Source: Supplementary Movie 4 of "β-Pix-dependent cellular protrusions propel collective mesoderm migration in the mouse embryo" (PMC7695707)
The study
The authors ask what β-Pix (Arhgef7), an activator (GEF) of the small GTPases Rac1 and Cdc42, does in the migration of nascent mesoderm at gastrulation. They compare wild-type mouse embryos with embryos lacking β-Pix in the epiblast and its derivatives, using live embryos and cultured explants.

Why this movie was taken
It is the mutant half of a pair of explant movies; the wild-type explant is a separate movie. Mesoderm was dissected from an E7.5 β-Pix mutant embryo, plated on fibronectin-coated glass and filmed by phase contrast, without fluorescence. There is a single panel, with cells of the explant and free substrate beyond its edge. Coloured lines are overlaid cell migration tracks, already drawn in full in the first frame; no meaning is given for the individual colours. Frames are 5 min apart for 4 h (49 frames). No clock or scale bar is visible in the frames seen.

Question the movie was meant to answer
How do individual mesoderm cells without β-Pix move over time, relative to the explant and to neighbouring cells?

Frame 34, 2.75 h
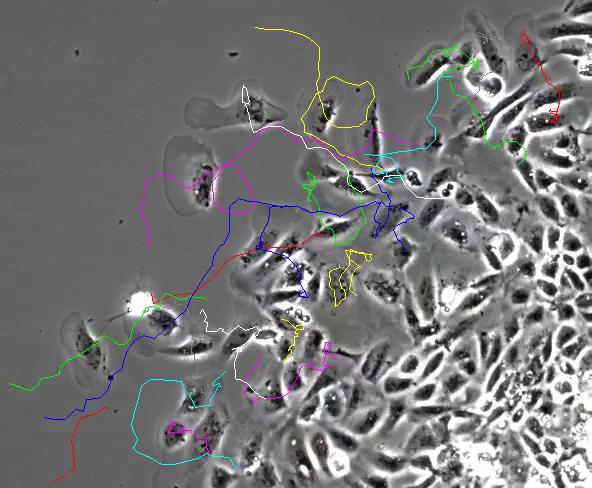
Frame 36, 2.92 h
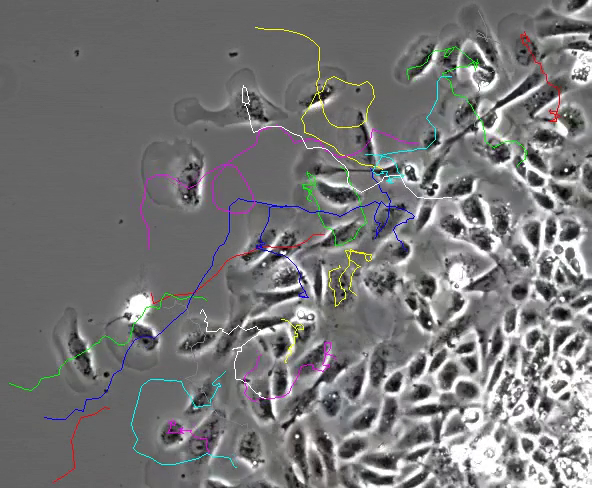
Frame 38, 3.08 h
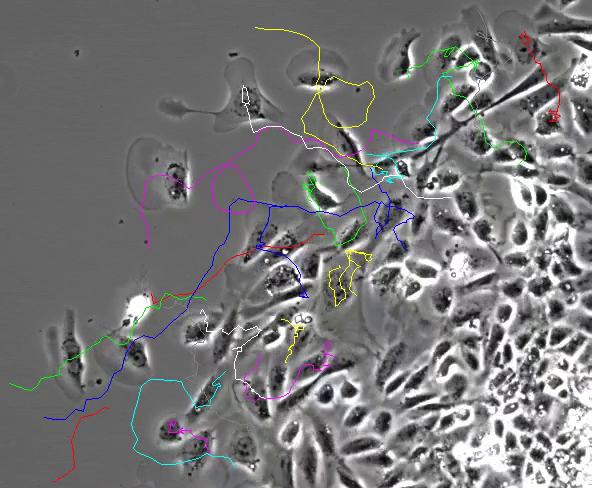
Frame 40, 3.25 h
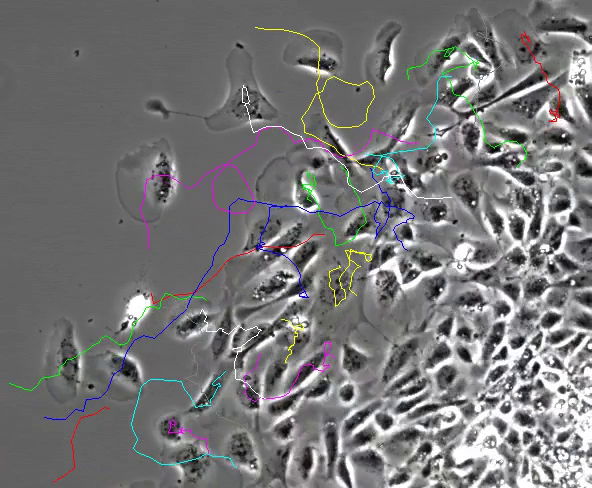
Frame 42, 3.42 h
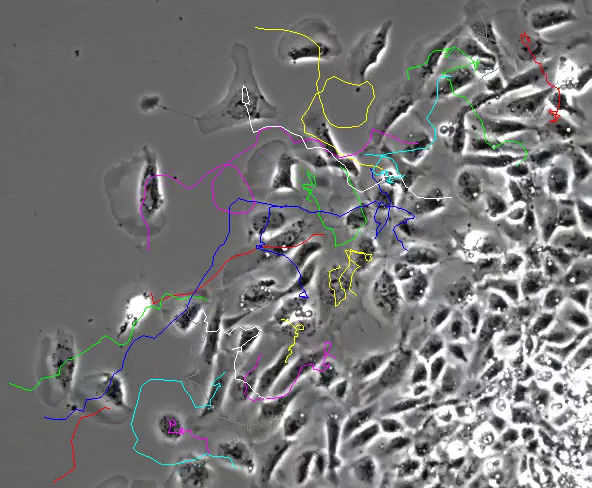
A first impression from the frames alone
A distal knob on a thread creeps outward while its cell body stays still, then is reeled back. Frames: the lobe narrows to a knob on a thinning thread, the knob moves a little farther out up to about 3.5 h with the body nearly fixed, and it is drawn back between 3.83 and 3.92 h without moving the body. Established: cell fragments with actin machinery can crawl independently. Inference: the knob may keep its own protrusive and adhesive activity, partly uncoupled from the body, making a failed front a semi-autonomous fragment. Passive displacement or a stuck particle is less likely but possible.

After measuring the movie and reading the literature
Tethered cell tip advances, then rejoins its cell
In one cell of a mouse mesoderm explant lacking β-Pix, the front of a protrusion kept advancing for about 20 minutes while its link to the barely moving cell thinned to a thread, then stalled and shrank to a knob, and was taken back after the base of the same protrusion grew out towards it.

What cannot be tested comes first. The movie has no label, so nothing here shows actin, adhesion or Rac1 activity in the knob, and a single event cannot tie it to the loss of β-Pix.

What is seen is one cell, with one such event. It puts out a west and a north lobe. The west lobe keeps advancing while its neck narrows, and from frame 38 the link is 1-3 px wide. The front then gains about 18 px more, at 6, 6, 3 and 3 px per frame, and is static in frames 43-45. The cell body drifts only about 8 px over frames 34-45, in the same direction, and a fixed speck shows no stage drift. The first reader's main point, an outward-moving tip with a nearly still body, is confirmed.

Several measurements weaken the idea of a crawling fragment. The knob's rear moves 32 px while its front moves 18, and its area halves as its contrast doubles. Much of the 'creep' is thus the back of the lobe contracting towards a slowing front. The front decelerates once tethered. Nor is the return simple reeling in: it begins between frames 45 and 46, and the stump of the same lobe closes about 20 of the roughly 29 px of gap. That stump advances as a broad front, so I withdraw my earlier statement that it grows along the thread. Tip and stump join by frame 47 and the tip respreads. The thread stays darker than parallel control lines in every frame from 40 to 46, so severing and re-fusion is unlikely.

In favour of some local drive, the front's speed does not jump as the thread forms and resembles a neighbour's lamella. Within the same cell, the collapsed north lobe leaves a tiny bead that moves only inward. I put some local lamellipodial drive at about 60%, and sustained independent crawling at about 15%.

The wild-type explant shows a dark-tipped stalk that contracts and respreads, so that cycle is not special to the mutant. I saw no tethered advancing knob there, but no frequency was measured in either genotype.

The paper reports protrusion over most of the mutant perimeter; Fig. 3b includes this cell, unmarked, and the supplement does not show explants. Cells torn into motile pieces by competing fronts are known, and a thin cable between parting halves is modelled. This is a modest new case of a known kind.

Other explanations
1. Lobe collapse onto a distal adhesion with no crawling. For: rear 32 px against front 18 px over frames 38-42; front static 43-45. Against: the front itself gains about 18 px after the neck is a thread. About 30% as the whole explanation.
2. Retraction fibre with terminal bead. For: the north lobe does this. Against: its bead is 5-9 px in area, moves only inward, and does not respread; the knob is about 140-290 px. About 4%.
3. Debris or passive drift. For: particles come and go in single frames. Against: continuous descent from the lamella and rejoining. About 1%.
4. Full severing and re-fusion. For: thread contrast falls to about 3 levels. Against: the line stays several s.d. above controls in every frame 40-46. About 2%.
5. For the return, pure reeling in, as the first reader wrote. For: the knob moves 11-12 px/frame at once when it starts. Against: the stump closes about two thirds of the gap.

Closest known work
Nearest: PMC7265309 (opened by keyword). Dendritic cells with disrupted microtubules or lacking Lfc lose coherence: competing protrusions keep migrating until the cell ruptures into motile pieces, and over 25% of Lfc-/- cells fragment into migratory cytoplasts. Same: fronts that keep moving apart in a mutant or treated cell. Differs: confined amoeboid cells and complete rupture. Left as new: a near-severed tip on flat fibronectin that stops and is recovered, in one β-Pix mutant mesoderm cell.
PMC2645504 (opened by keyword): cytofission model, two parts crawl apart and leave a thin connecting cable. Same geometry; theory only.
PMC5206284 (abstract only): moving and non-moving states of lamellipodial fragments, modelled.
PMC7842913 (abstract only): failed rear retraction, dragging and fragmentation; rear, not front.
PMC7695707 (source, opened): expanded protrusion zone, no fragment.

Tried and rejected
Stage drift and repeated frames. My earlier reading that a separate sister arm grows along the thread: withdrawn. The outgrowth is the stump of the same lobe, and it advances as a broad front (lower rows move from x 199 and 202 at frame 42 to 181 and 181 at frame 46) with the thread at its upper corner, so following the thread is not shown. My doubt about thread continuity: tested and largely removed. Failed measurements, not used: dust search in a check, knob segmentation at frame 34 in a check, stump values of the upper row at frames 39-41 in a check (they include the thread), and neighbour front at frames 31-34 and from 40 on in a check. A strand between a rounded bright cell and its neighbour was not counted. Free-edge cells were surveyed by eye in sampled frames and not counted, so no frequency is given. Physical scale: the bar of Fig. 3b is not legible, so distances are in pixels.

